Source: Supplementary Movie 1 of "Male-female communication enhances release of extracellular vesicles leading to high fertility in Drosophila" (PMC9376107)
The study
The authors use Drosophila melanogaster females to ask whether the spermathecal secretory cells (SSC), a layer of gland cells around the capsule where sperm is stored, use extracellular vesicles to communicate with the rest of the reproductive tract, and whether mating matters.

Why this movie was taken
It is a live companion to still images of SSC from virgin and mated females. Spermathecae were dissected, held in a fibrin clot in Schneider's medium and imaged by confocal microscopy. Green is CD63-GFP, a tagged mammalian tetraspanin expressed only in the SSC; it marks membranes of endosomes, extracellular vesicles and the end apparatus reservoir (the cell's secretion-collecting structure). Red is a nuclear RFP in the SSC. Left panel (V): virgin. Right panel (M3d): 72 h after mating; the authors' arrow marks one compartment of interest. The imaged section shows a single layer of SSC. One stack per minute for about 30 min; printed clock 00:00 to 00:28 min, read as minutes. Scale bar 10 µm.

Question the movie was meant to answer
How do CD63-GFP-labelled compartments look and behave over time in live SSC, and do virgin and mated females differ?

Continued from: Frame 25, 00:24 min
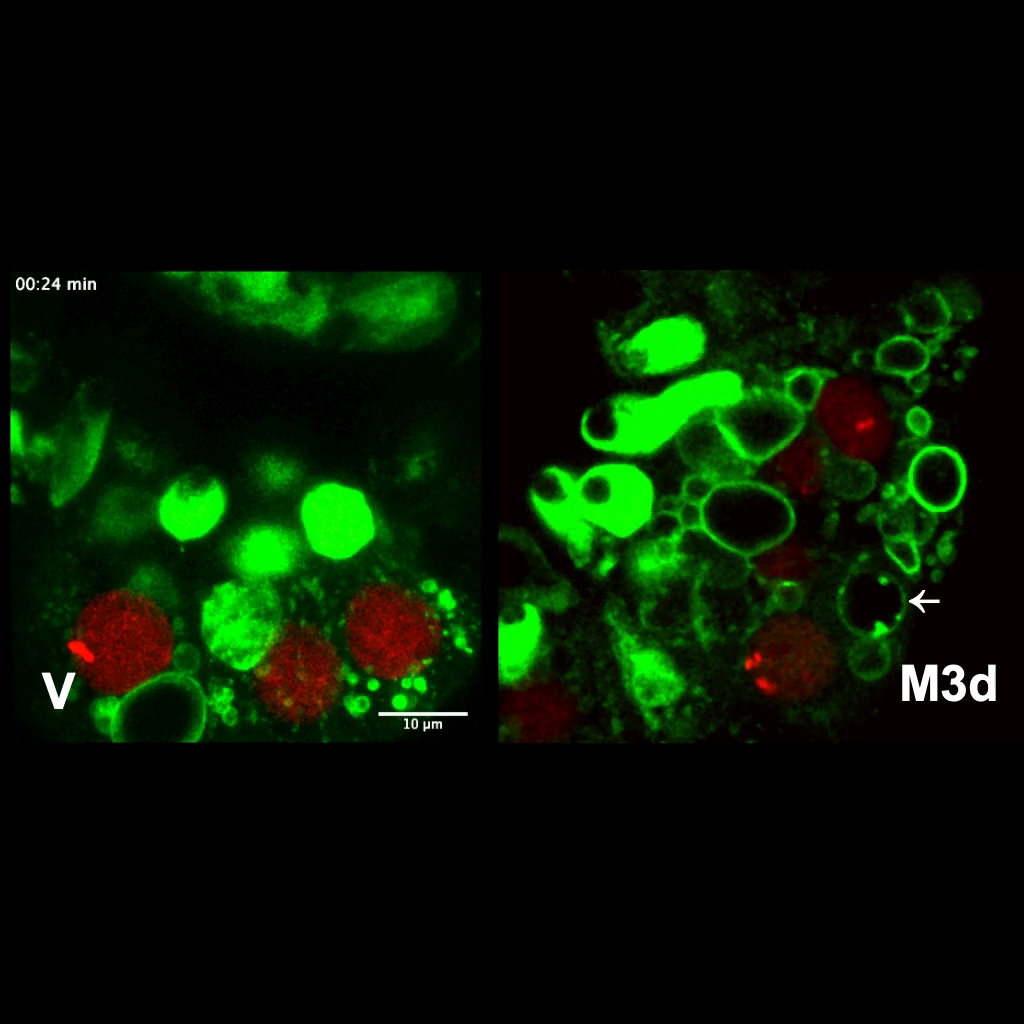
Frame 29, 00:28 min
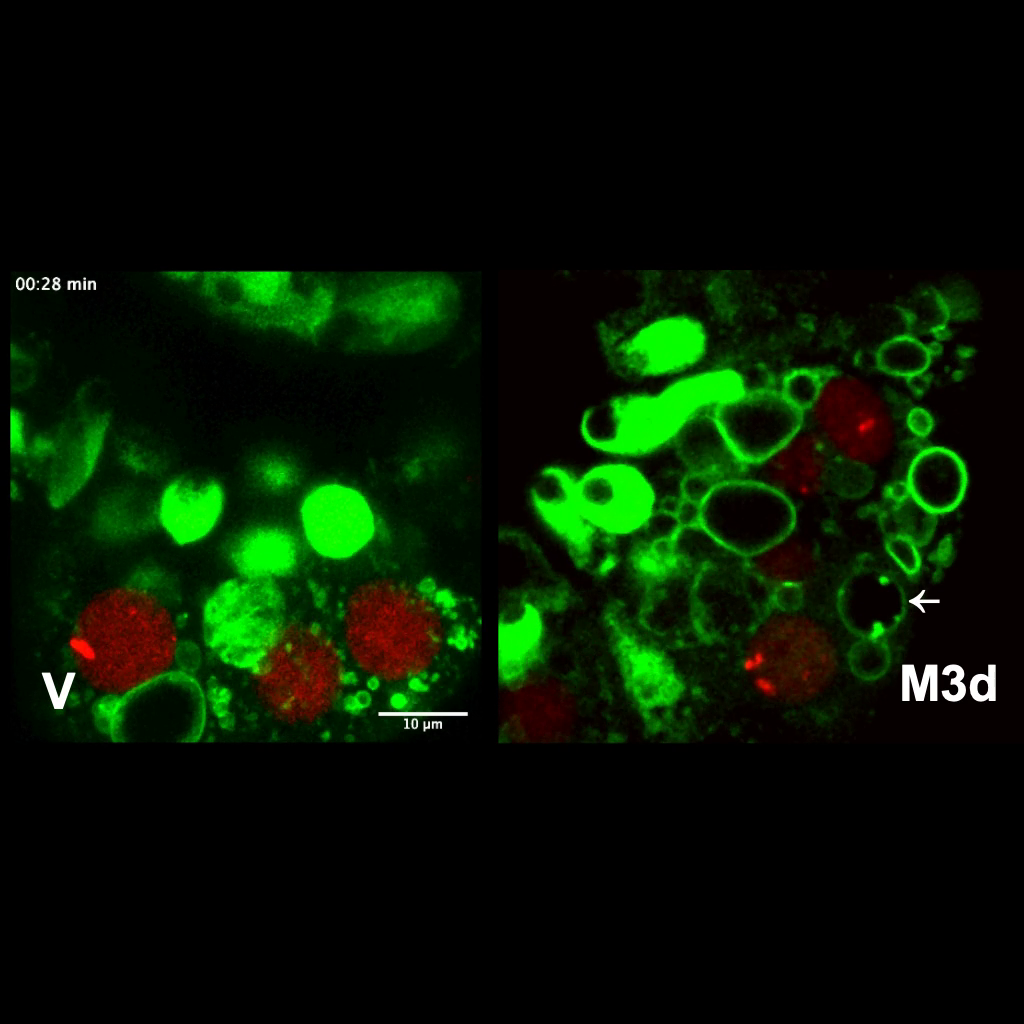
The virgin cells' endosomes keep gathering to the end, while their reservoirs stay full. Beside one nucleus, CD63-GFP vesicles draw into a nearly continuous chain by 27 min and break into separate clusters a minute later, favouring reversible tethering or crowding over stable fusion. The chain comes and goes, but the large clusters do not: brightly labelled area there is now about twice that at 00:00. That could be net gathering of endosomes, although the section has also shifted. Beneath the nucleus, two vesicles merge into one lump, then show a ring and finally a flattened shape; fusion is possible but unresolved. The small endosome that seemed to fill shows a dark lumen again within a minute, so inward CD63 sorting now looks less likely than a cut near its edge.

In the mated cells, a compartment with a thin rim and dark lumen is now recognisable where the dense body faded, probably through continued depth drift. The arrowed vacuole's upper punctum dims and recovers once more, and its small neighbour stays in contact, now for at least twelve minutes.

Over 28 minutes, both epithelia thus pair stable reservoirs and vacuoles with mobile small endosomes. Large vacuoles look more abundant after mating, but no release is resolved, and one example each cannot establish a mating effect.

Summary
Spermathecal secretory cells collect secretion in extracellular end-apparatus reservoirs that drain by canals into the sperm-storing capsule (PMC5427495). CD63-GFP labels these reservoirs densely on the capsule-facing side. Around the nuclei it marks small endosomes and vacuoles up to about 10 µm across with CD63-poor lumens. From 00:00 to 00:28 the reservoirs in both females kept their bulk signal. The mated section jumped in depth at 00:04 and then drifted steadily the other way, past its starting depth. That drift explains most large changes there: a dense body fading by 00:12, another vacuole emerging against the elongated reservoir by 00:20, and a basal compartment clearing. The arrowed vacuole, about 7.5 µm wide, kept large puncta on the inner face of its wall, with a smaller compartment touching it from at least 00:16 to 00:28. In the virgin, a 4 µm endosome holding a mobile 2 µm CD63 body lost its visible ring by about 00:09. Small virgin endosomes clustered and dispersed beside the nuclei, and beside one nucleus larger clusters appeared at 00:19 and kept growing to 00:28, probably by transport and tethering. No fusion or release was resolved.

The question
The movie answers partly. It shows clearly that live cells pair persistent reservoirs and vacuoles with mobile small endosomes: the arrowed vacuole and the virgin's full reservoirs persist in every frame from 00:00 to 00:28, while the virgin's basal endosomes differ between 00:12, 00:20 and 00:28. Both females hold compartments that look multivesicular. Large, thin-rimmed vacuoles look more abundant in the mated female, most clearly at 00:20 and 00:28, but part of that increase is vacuoles drifting into the section, and the virgin holds one throughout. With one example each, sections that drift in depth and no matched cell regions, neither abundance nor dynamics can be attributed to mating. Vesicle release is not shown; at one stack per minute, brief fusion could be missed.

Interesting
1. The arrowed vacuole's lower punctum slid about 1.5 µm along the inner wall between 00:04 and 00:20, ending where the smaller compartment touches. Its upper punctum faded at 00:22 and 00:26 and returned within a minute each time. Tethered but mobile clumps of intraluminal vesicles would behave this way, and the contact could be a docking site. Confidence that the upper punctum lies inside the wall is high, that the two compartments lie together moderate, and in docking low. In the study's companion movie, at 7 s per stack, bright patches along a large endosome's wall change within about half a minute, so faster volumetric imaging with Rab7 and lysosome markers, plus correlative electron microscopy, would test it.

2. A basal mated compartment changes from hazy with puncta (00:00, 00:04) to a bright rim around a dark lumen (00:12 to 00:28). Its haze jumped with the 00:04 depth shift, then cleared steadily as its outline widened from about 6.8 to 7.5 µm, so a cut moving toward its equator is likeliest. Loss of internal vesicles, by degradation or back-fusion with the rim, is possible; confidence in it is low. Whole-volume CD63 measurements, with and without blocked lysosomal acidification, would separate these.

3. A virgin body beside the nuclei, about 10 µm wide at the start, stays mottled throughout, unlike the smooth-looking reservoirs. It may be a reservoir cut through folded membrane, or a multivesicular compartment. Confidence in the texture is high, in its identity low. Electron microscopy or co-labelling of microvillar actin and Rab7 would identify it.

